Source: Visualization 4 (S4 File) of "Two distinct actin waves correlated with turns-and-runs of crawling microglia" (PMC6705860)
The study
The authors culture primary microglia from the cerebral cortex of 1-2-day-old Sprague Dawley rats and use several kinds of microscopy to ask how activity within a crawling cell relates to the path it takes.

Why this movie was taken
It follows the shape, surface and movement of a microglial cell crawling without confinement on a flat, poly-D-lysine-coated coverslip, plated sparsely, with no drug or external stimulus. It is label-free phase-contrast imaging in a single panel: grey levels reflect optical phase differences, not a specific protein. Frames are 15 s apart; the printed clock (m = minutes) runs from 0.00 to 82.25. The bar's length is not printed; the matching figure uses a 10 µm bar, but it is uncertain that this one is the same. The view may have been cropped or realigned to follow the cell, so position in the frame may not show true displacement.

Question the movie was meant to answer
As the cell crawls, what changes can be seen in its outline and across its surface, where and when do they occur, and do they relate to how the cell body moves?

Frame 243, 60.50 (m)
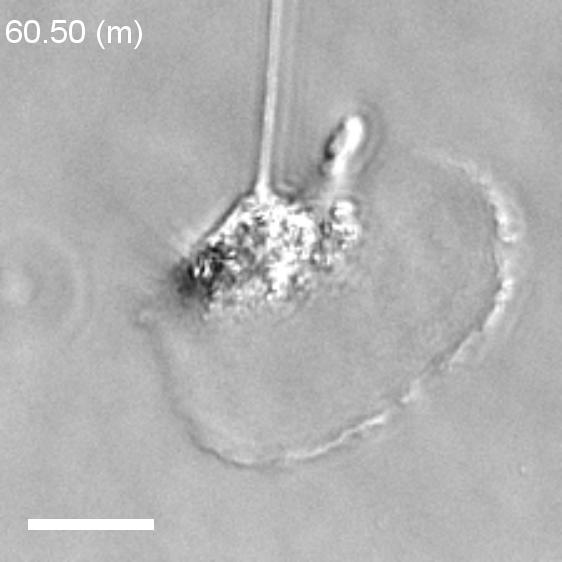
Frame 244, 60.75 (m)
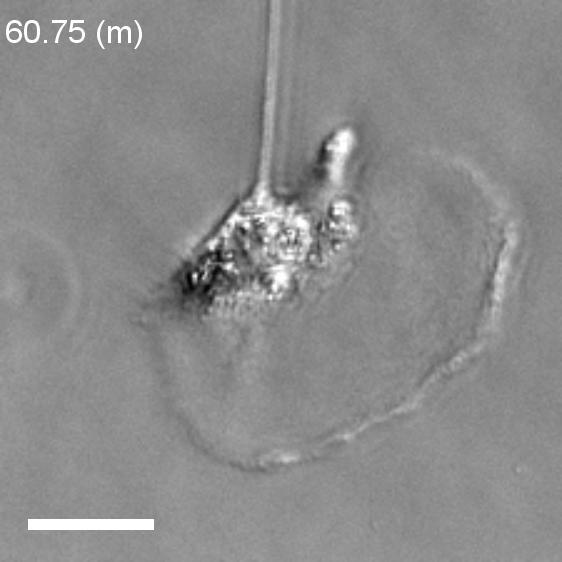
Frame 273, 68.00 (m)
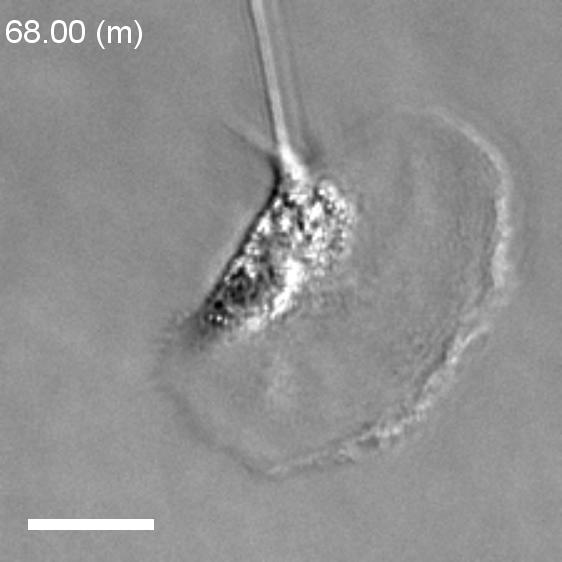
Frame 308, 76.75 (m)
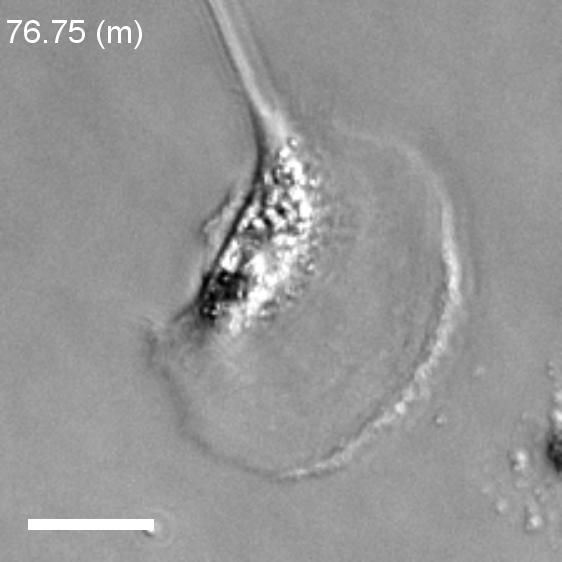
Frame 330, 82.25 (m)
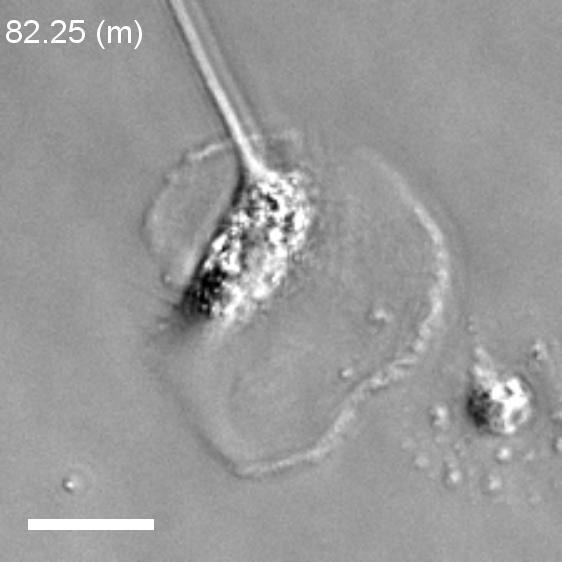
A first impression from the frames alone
A veil at the rear waits for minutes and then opens into a second lamellipodium within about half a minute. Seen in the frames: a thin fold stands along the rear margin from 76.75 min, remains narrow, then broadens at 80.50-81.00 into a rimmed lobe that reaches past the strand base. The body keeps going forward. The delay followed by fast expansion and arrest looks like a threshold event. Inference: candidates are a raised ruffle flattening onto the coverslip, loss of a cortical or adhesive restraint, or a second actin-polymerising front that competes with the first and precedes reversal. The movie ends too soon to choose.

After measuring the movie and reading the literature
A folded flap opens behind a crawling microglia
In one crawling brain immune cell, a thin fold that had stood along the back edge for about four minutes opened backwards into a wide flap within about half a minute, once, while the cell kept crawling forward.

What cannot be tested comes first: no height, actin or Rac signal exists here, frames are 15 s apart, and the movie ends 75 s after the event. Everything below rests on one event in one cell.

Seen. The cell crawls right and down with a broad lamellipodium ahead and one strand behind. A thin fold appears along its rear at frame 306 (76.25 min) and stays narrow for more than four minutes, creeping slightly outward. From about 319 it kinks into a bright spur with a diffuse shadow. Between 80.50 and 81.00 min it opens into a wide, thin, rimmed lobe, whose upper rim later passes the strand base. Clock, debris and brightness are continuous, so the observation is real.

Measured against debris, the rim moves outward from 323 to 325 by 33 and 27 px on two lines but only 11 and 10 px on two others, with blurred edges at the start. It then moves forward with the cell by 12-14 px on three of four lines; on the fourth it gains 3 px, returns and stays fixed. The body keeps going forward, roughly 39 px per 2.5 min against 29 before (hand-summed). There is no sign within the recording of a second front pulling the cell back, so 'second lamellipodium' is stronger than the evidence.

Inferred. A raised ruffle falling open is the best reading (about 55%): a fold was there first, its outline blurred with a shadow, and the rim sharpened over 15 s while debris stayed sharp. Against it stand the earlier outward creep, the small jump on two lines, the one rim line fixed to the coverslip, and the later spread past the strand. Those favour some new actin growth (about 27%); pressure-driven expansion is less likely (about 12%). A notch in the front rim at about the same time is one coincidence, beside debris, and cannot show competition.

Repeats: 0 of 5 other movies in sampled frames, of which only S1 is a fair test; its new lobe grows over minutes from the flank of the front.

The source paper's Fig 3 uses this movie only to 80 min, and its text places ruffles 'only' or 'usually only' at the front. The nearest opened paper, a ruffle review, describes such veils and their unfolding under compression. What remains new is a single spontaneous opening at the rear of a moving microglia: ordinary ruffle behaviour in an unusual place, of modest interest.

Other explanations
(a) New actin-driven second lamellipodium, about 27%. For: rimmed sheet like the front's, slow outward creep beforehand, one rim line fixed to the coverslip, spread past the strand. Against: quick arrest and 3 of 4 rim lines moving forward afterwards, though retraction of a newly made sheet would look the same. (b) Pressure-driven expansion after loss of a cortical or adhesive restraint, about 12%. For: speed; body looks darker at 321-323. Against: flat, ruffle-rimmed lobe preceded by a fold. (c) Competition with the front before reversal, about 5%. For: a notch forms in the front rim at about 322. Against: debris lies just ahead and the body does not slow. The movie ends too soon to test it. (d) Focus jump, splice or crop artefact, about 1%.

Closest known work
Nearest opened: PMC11507850 (review, opened by keywords): linear ruffles are veil-like edge folds that form within about 1 min and lift backwards, and ruffles can unfold in compressed chondrocytes. Same structure; left as new is only one spontaneous rearward opening at the back of a moving microglia. PMC6705860 (source, opened): front ruffles rise and fold back with a ~6 s period; differs in place, direction and time scale. PMC3110194 (opened by keywords): rat microglia with ruffling fronts and rear tails; no rear lamellipodium in the passages returned. PMC7380942 (opened by keywords): GTPase waves reach the rear and lead to retraction, in MDA-MB-231 cells; a possible signal, not this outcome. Not opened, abstract opening only: PMC7463699 (FAK and the cell rear in fibroblasts; a relevant gap), PMC5206284, PMC7153896, PMC8042924.

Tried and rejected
Focus change, splice and brightness jump: not supported. Periodic failed openings, suggested by kymograph streaks at 288, 306 and 323: frame 288 shows only small edge roughness, so no periodicity is claimed. Earlier rear event at about 26-34 min: a bulge that becomes a bead on a tether, not a sheet. Debris template tracking before frame 323 was clipped or caught by the scale bar; window correlation shifts in whole raw pixels were used instead. The outermost-bright threshold in a check was too noisy. Scale from Fig 3A by eye suggested a bar longer than 10 um; unresolved, so pixels are reported. I did not scan every frame of the whole movie's rear margin, so 'one event' means one seen in the sampled frames.

